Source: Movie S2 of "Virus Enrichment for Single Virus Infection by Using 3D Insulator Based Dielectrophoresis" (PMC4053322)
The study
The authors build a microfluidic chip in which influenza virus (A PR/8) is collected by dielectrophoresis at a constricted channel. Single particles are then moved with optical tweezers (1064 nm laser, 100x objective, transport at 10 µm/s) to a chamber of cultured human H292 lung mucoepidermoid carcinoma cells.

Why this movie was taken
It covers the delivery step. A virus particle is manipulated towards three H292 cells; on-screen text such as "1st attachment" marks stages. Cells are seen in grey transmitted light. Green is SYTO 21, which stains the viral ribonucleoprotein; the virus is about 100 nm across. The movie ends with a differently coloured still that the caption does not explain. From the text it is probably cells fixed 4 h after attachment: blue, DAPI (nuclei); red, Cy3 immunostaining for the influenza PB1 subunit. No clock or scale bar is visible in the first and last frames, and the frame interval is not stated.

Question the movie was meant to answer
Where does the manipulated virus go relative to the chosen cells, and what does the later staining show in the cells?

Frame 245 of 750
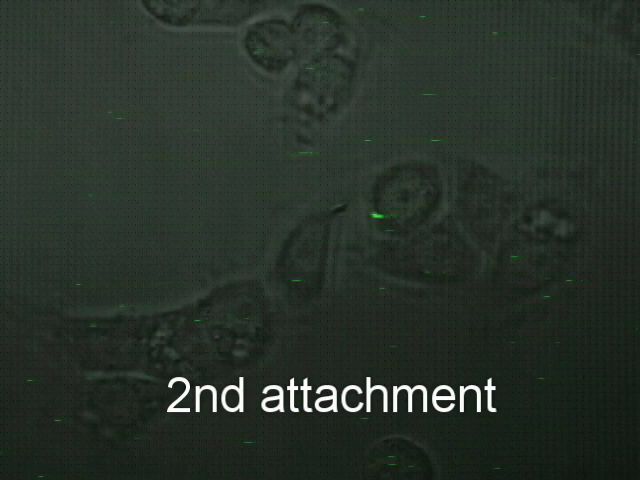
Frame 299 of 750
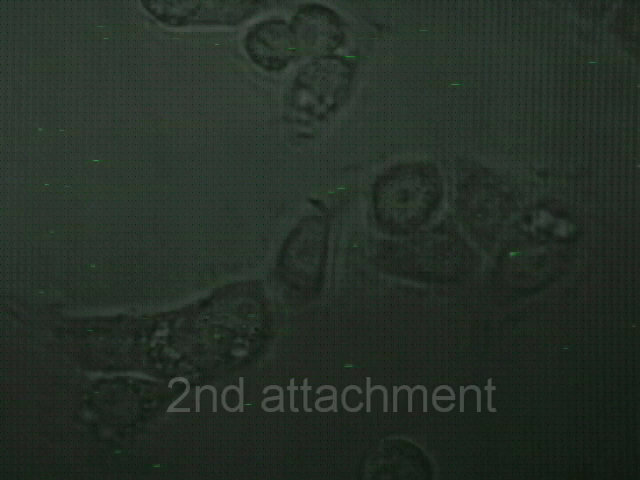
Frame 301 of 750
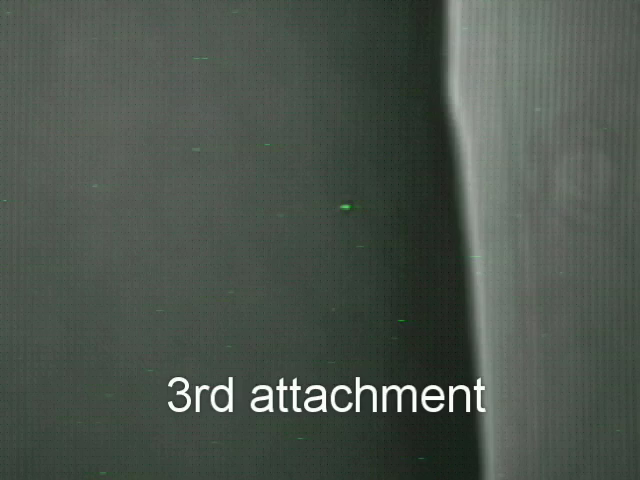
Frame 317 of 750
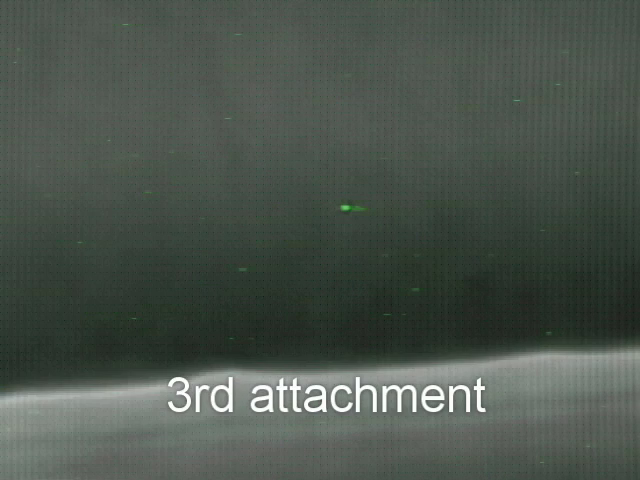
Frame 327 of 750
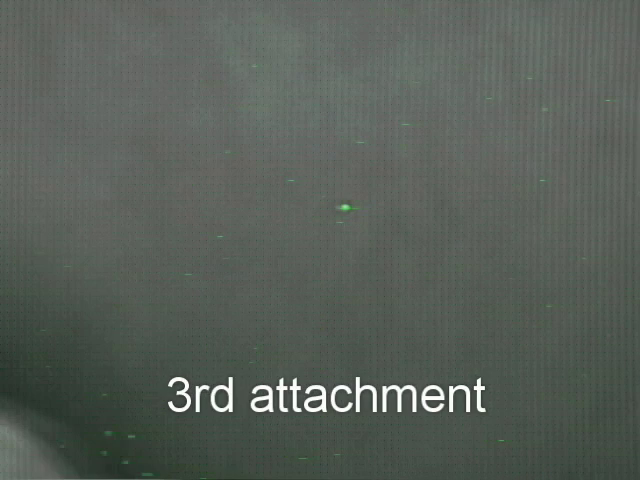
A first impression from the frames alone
The second particle seems to move into the laser focus as the tapered cell's tip swings out of it. Seen: the third particle holds one fixed place in the field throughout transport, which should mark the trap. The tapered cell's dark tip sits at about that place in frames 179-245, while the second SYTO 21 signal lies to one side at the island cell's margin. By about frame 279 the signal is close to the trap position and the tip has swung off it. Inference: the notes read this as the particle leaving the cell. It may instead be laser recapture: the cell tip first occupied the trap, then escaped, and the particle was drawn in. If so, the laser may have removed a particle from the cell surface, or the two were mechanically linked.

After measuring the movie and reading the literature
Virus-carrying laser also snagged a neighbouring cell's tip
In the one delivery that shows it, the laser carrying a fluorescent virus seems also to have dragged the tip of a neighbouring cell; when that tip slipped back, a green particle left the target cell's edge at nearly the same moment, passed the laser position without visibly settling there, and was lost.

What cannot be tested comes first: there is one event, no laser log, and no proof that the particle that leaves is the one carried in. Cause and mechanism are therefore inferred.

To deliver influenza virus, the authors hold a fluorescent particle in a fixed laser focus and move the stage. The first reader proposed that in the second delivery the focus first held a neighbouring cell's tip and later, when the tip escaped, drew the particle back in. The first half holds up well in that one delivery of three; the second does not.

The third delivery fixes the trap at (347, 207). Before the second delivery arrives, the tapered cell's tip is a resting V, matched in 5 of 5 frames. The trap sweeps across it between 167 and 169; the V is then absent in 8 of 8 frames and returns in 13 of 13 frames from 275. During the stage move the dark tip ranges over less distance in the field than relative to its cell (8 by 9 against 20 by 15 px), though this rests on five frames and, in x, on one of them. The tip lies 5-13 px from the trap centre, so it was held near the focus, probably by the laser.

The carried particle is at the trap until 183. After a focus excursion a particle appears at the target cell's edge, about 30 px (4.5 µm) from the trap. From about 265 it leaves, passes 6.4 px from the trap, pauses about 10 px away, and is lost after 285 apart from weak or distant spots. The trap box then holds no excess green, while the same test finds the carried particle in both deliveries. Lasting recapture is unlikely; brief weak capture is not excluded, because the particle in clip 1 scatters 4.5 px.

Tip and particle each shift about 25 px in x, with separation 36-39 px. The lag is 2 frames but its interval includes zero, vertical motions diverge, and no thread is visible. A focus change starts at 263, so one operator action could have released the tip while a poorly attached particle left.

The paper shows this scene only at about frame 245, in Fig. 6, and mentions neither the tip nor the departure. Fig. 7 cell 2 is PB1-positive, so the particle seen leaving need not be the one that infected it. The group's 2013 paper already describes released viruses that fail to bind and membrane-bound beads springing back when the laser goes off. New here is one bare tip snagged during delivery: a caution about what 'attachment' means in this clip.

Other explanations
1. LASER RECAPTURE (first reader). For: particle moves toward the vacated trap, comes within 6.4 px, and stays within 2 px for three frames (279-283) about 10 px from the trap and about 5-6 px from clip 1's mean position. Against: starts 30 px away, beyond a focus the paper gives as about 2 µm wide; trap box empty in 287-299 (63rd percentile); clip 3 scatter under 1 px. Lasting recapture about 0.05, brief weak capture about 0.1.

2. MECHANICAL LINK by a thin tether. For: equal 25 px shifts in x, near-constant separation. Against: n = 1; y diverges; lag interval includes zero, so it gives no order; the particle was at the trap beside the tip in 175-183; no thread in averaged images, though these had no positive control; a common trigger at 263 would give the same timing. About 0.17.

3. INDEPENDENT DETACHMENT OR DIFFUSION. Step size does not separate before from after (3.6 px both; 7 and 8 steps). Compatible with the best explanation; the timing would be chance.

4. STAGE DRIFT OR FLOW. Cells move 1 px or less in 233-275, excluding drift; local flow untested. About 0.05.

5. GREEN NOISE. Best frames peak at 40-74 against window maxima usually 10-20. Excluded for bright frames, not for weak ones (241, 251, 255-259, 277).

6. ACTIVE CELL MOVEMENT of the tip. Loss of the V as the trap crosses it argues against it, but n = 1. About 0.1.

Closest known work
Nearest: PMC3715512 (opened, passages read): same group, cell line and tweezers. Virus released on an S/G2/M cell moved quickly, did not bind and was recaptured; on a G1 cell it bound and could not be recaptured. A membrane-bound bead returned to its position when the laser was turned off. What is left as new: one bare cell tip caught incidentally during virus delivery, with near-simultaneous loss of a particle from the target cell.

PMC13320001 (opened, passages read): tweezers review; rupture forces of about 12-23 pN for influenza-coated beads on cells; viruses prone to escape traps. No snagged protrusion in the passages read.

PMC2872980 (opened, passages read): unlabelled neurons moved directly, low power chosen to avoid trapping debris. Same: direct and unwanted trapping. Differs: no virus.

PMC6689027 (abstract only): filopodia pulled through laser-trapped beads.

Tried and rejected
Stage drift: cells 1 px or less. Green speckle: comparison windows. Lasting recapture: distance to trap and trap-box signal, with positive controls in 175-183 and clip 3. Visible tether: none seen, no positive control. Repeated frames: successive green frames correlate 0.39-0.64. V template from frame 295 separates held from rest less well (held 0.56-0.70, rest before 0.75-0.84). Tip order versus particle: lag interval includes zero. Tip tracking in 193-231 failed and was not used.

